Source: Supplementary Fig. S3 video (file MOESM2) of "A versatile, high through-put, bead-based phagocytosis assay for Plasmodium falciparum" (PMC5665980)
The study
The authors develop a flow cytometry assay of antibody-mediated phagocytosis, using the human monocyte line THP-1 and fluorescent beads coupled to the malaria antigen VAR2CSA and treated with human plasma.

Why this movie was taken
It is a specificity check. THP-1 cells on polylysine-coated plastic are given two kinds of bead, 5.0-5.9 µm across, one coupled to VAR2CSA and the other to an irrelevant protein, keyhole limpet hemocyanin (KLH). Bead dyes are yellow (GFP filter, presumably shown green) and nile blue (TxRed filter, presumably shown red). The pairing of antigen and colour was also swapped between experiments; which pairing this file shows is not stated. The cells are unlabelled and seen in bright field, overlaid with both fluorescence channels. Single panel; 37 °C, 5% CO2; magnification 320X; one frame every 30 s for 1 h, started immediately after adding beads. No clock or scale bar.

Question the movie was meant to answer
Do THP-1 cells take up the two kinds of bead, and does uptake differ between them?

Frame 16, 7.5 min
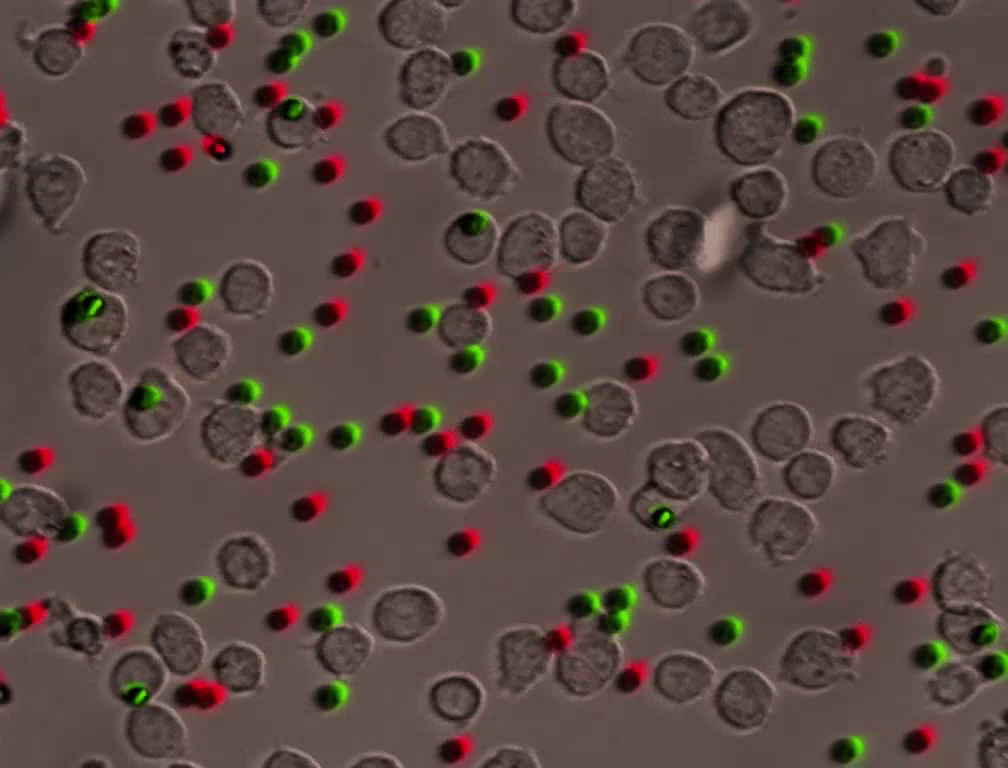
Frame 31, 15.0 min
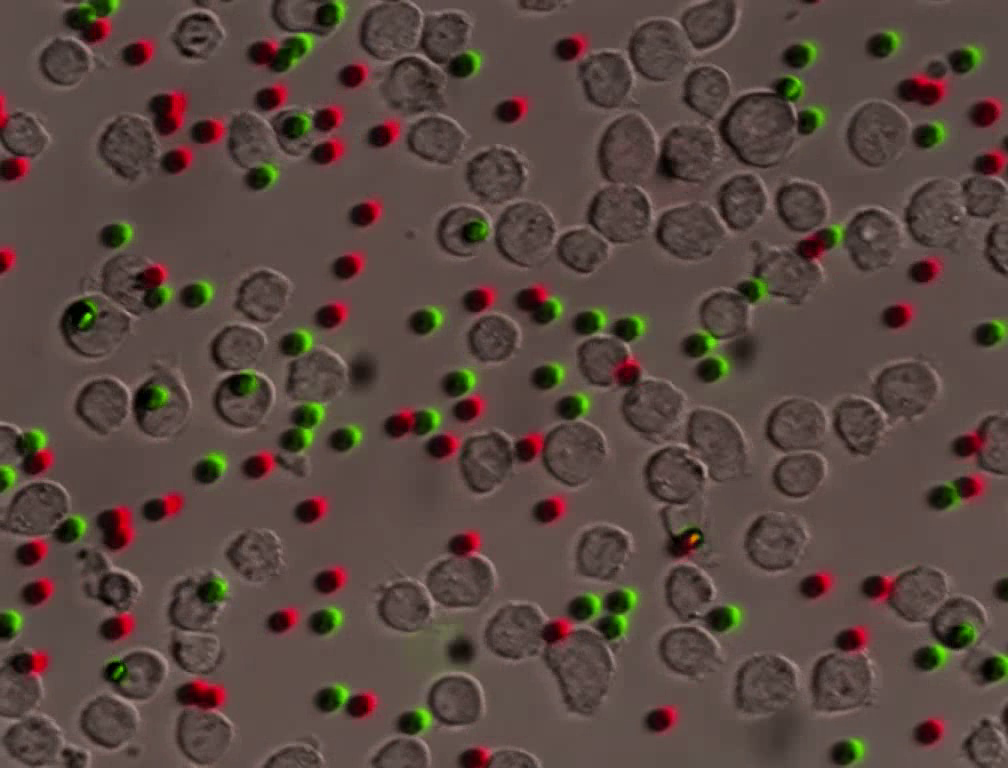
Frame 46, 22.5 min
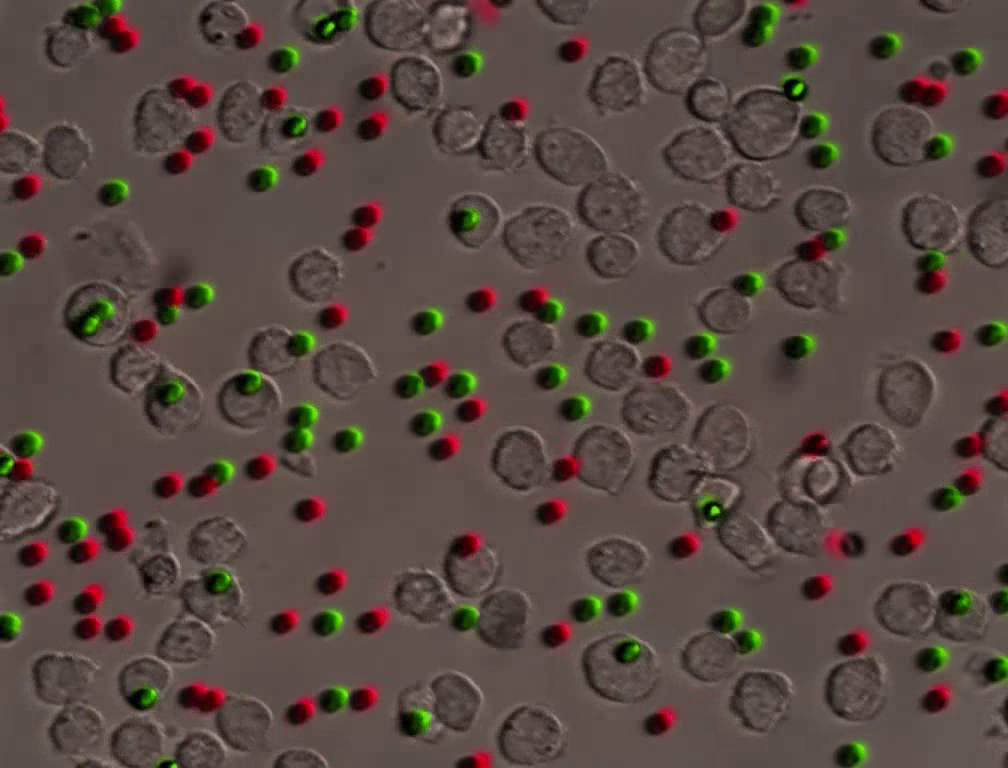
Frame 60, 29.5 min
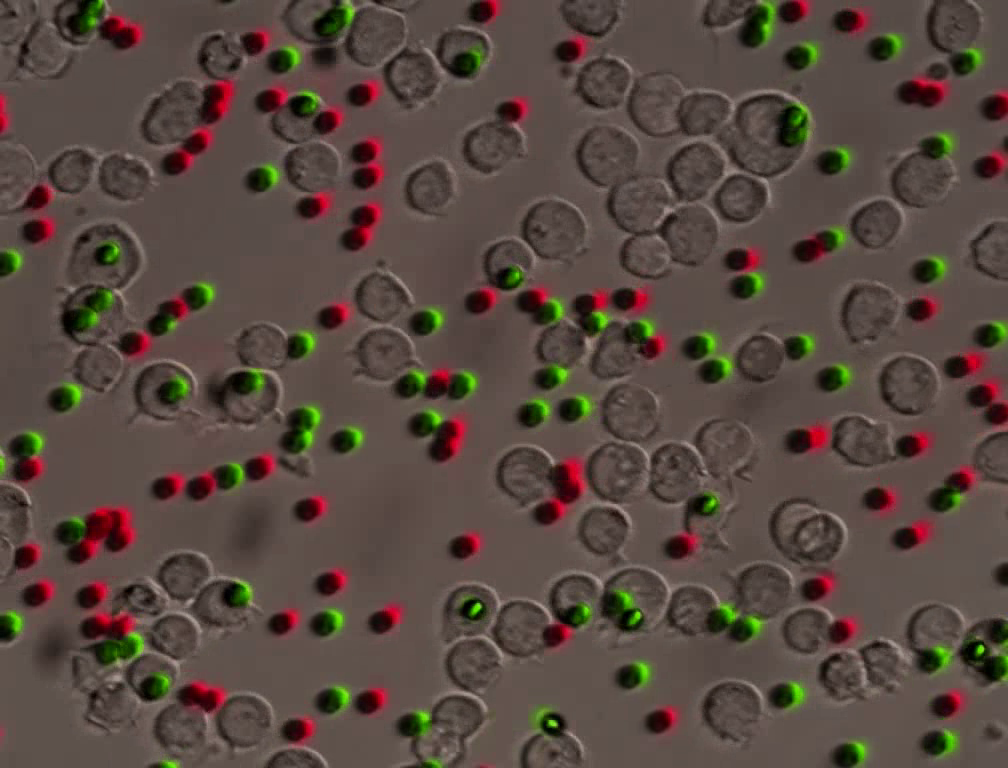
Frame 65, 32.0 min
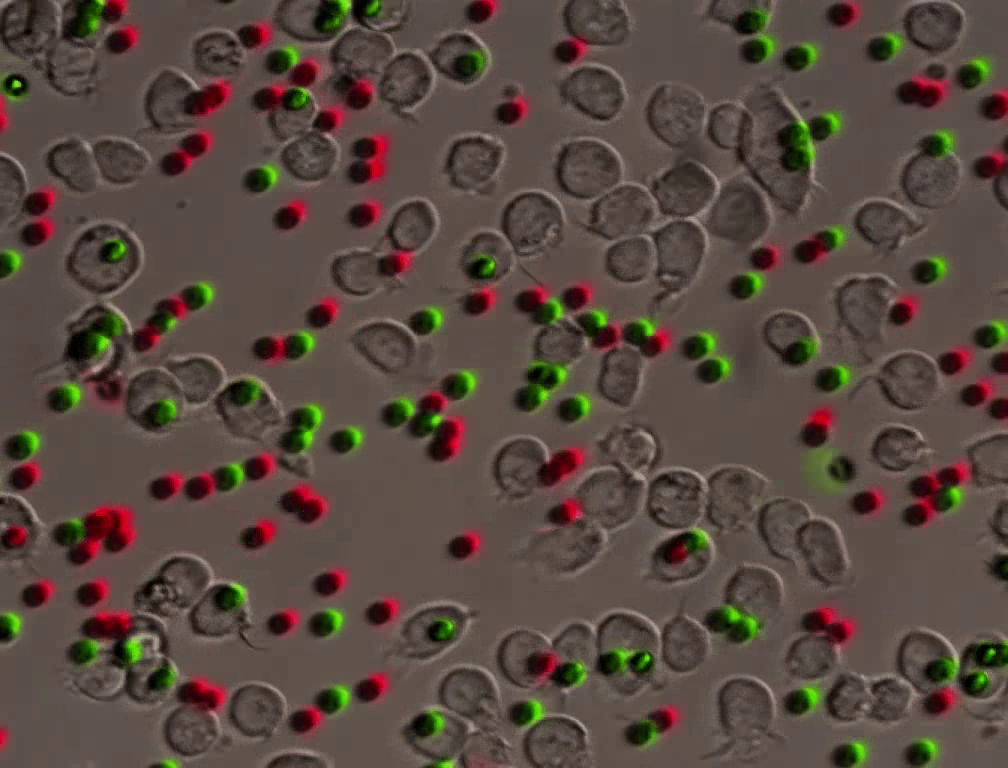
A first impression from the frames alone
One cell touches the same nile blue bead for over 20 min, then takes it together with its GFP-filter bead within about a minute. Seen: a nile blue bead that hardly moves lies at the lower end of this loaded cell from about 6.5 min. It is overlapped at about 12-17 min, lies clearly outside at 20.5-24 min and is still outside at 30.5 min. By 31.5-32 min both beads are within the outline, and they stay together while the cell crawls and rounds to 60 min. Inference: the switch from repeated non-capture to capture coincides with cell retraction and with the two beads meeting. That favours hitchhiking in one membrane cup, or transfer of IgG or serum protein between beads, over independent recognition. In other work, macrophages engulfed uncoated particles joined to IgG-coated ones (PMC11596049). If common, mixed-antigen assays would score some control beads as positive through proximity alone.

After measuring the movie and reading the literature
Control bead enters beside a target bead once
A human monocyte already carrying an antibody-target bead touched a control bead on and off for over 20 minutes and then drew it in within about a minute, but at least five other cells in the same movie took control beads with no target bead inside them, so this single event is not evidence of hitchhiking.

Three deciding tests cannot be run on this file: a z-stack or outside-bead label, a matched KLH-only movie, and red uptake per contact.

The event, one cell, is real. A THP-1 cell carrying a green bead reaches a red bead that has not moved since the start, touches it on and off from about 8 min, and at 31-31.5 min rounds up with both beads inside its outline. Tracking shows the red bead fixed within a few pixels for 30 min, then pulled in over frames 62-64 as the bead distance shrinks and settles. The pair travels with the cell to the end. By the supplement, green is VAR2CSA and red the KLH control, both treated with positive-control plasma.

The first reader's reasoning fails at two points. First, the beads did not newly meet at capture: they had overlapped in projection at frames 18-38, and nothing was taken up. Second, red beads do not need a green companion. Of eight clear red-only cells at 58 min I traced five, and all five took the red bead while holding no green one. In a single-reader count of about 80 cells, 2 held both colours where chance predicts 4-5. The difference is not significant and exposure is not corrected, so this rules out a large effect, not a small one.

One touching red-green pair offers a near-control: at frames 117-118 a cell takes the green bead and leaves the red outside. The focal cell later rests against two more red beads without taking them. Contact without uptake is not peculiar to control beads: in the reversed movie a VAR2CSA bead stays at the edge of a loaded cell from frame 95 to 137.

Some evidence goes the other way. In both cells that held green first, the red bead ended beside it, and in the focal cell both moved together. Joint uptake of coupled bead pairs is published (PMC11596049), so a shared cup remains possible here.

My reading is background uptake of control beads by motile cells, with two beads packed together in a small cell; its receptor is untested. The paper says KLH beads were not taken in the time-lapse and plots about 1-3% in Fig. S2; here 10-12 of about 80 cells appear to hold one. Without an outside-bead label that is a caution about the movie. Fig. 2 shows VAR2CSA beads only.

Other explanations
1. Shared cup or retraction-driven co-uptake with the opsonised bead (hitchhiking): about 20% for this event. FOR: simultaneous inward movement and lasting adjacency; shown elsewhere for physically coupled beads (PMC11596049); a second green-then-red cell (near x 900, y 630; green inside by about frame 62, red touching from 64, inside by about 76) also ends with adjacent beads. AGAINST: earlier overlap without uptake; the pair split at 117-118; another red bead stuck to that second cell's chain stays outside for about 20 min; no enrichment.

2. Transfer of IgG or serum protein between beads: about 5%. Untested. Both bead types had been incubated with positive-control plasma, so transfer is not needed for red beads to carry plasma protein.

3. Red bead only on or under the cell: about 5%. AGAINST: it leaves its fixed position, is ringed by the cell edge and travels with the cell for 28 min. No z-stack, so not excluded. The same doubt applies to individual beads in the census.

4. Colours or pairing misread: excluded. Fig. S3B gives VAR2CSA green, KLH red; dominant green uptake here and red uptake in MOESM1 agree.

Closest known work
PMC11596049 (opened): macrophages fed clusters of 2 um IgG-coated and 4.5 um uncoated beads engulfed the whole cluster, the uncoated bead following the opsonised one; if held by a capillary the uncoated bead was pinched off, and a single uncoated bead touching the same cell was not engulfed. SAME: an opsonised and a control bead end up inside one phagocyte. DIFFERENT: there the beads were coupled beforehand and uncoated beads were not taken alone; here they are not visibly coupled, separate repeatedly, and control beads are taken alone. LEFT AS NEW: only one example with free beads in THP-1 cells, mechanism unresolved. PMC2527561 (opening only, not opened): macrophages take up unopsonised latex beads through scavenger receptors, a possible background route. Other hits were seen as titles and openings only; none was closer.

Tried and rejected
Bead image change (bright spot to crescent) as a sign of internalisation: rejected. Automatic tracking of the green bead at frames 28-38 is poor where colours overlap, so those distances are approximate and images were used. Tracking after frame 73 is unreliable because red fluorescence falls below threshold. Claim that green-loaded cells take fewer red beads: dropped, p 0.11-0.51. Whether touching red-green pairs enter together: the one clear case split, not a rate. Colour misassignment: rejected.

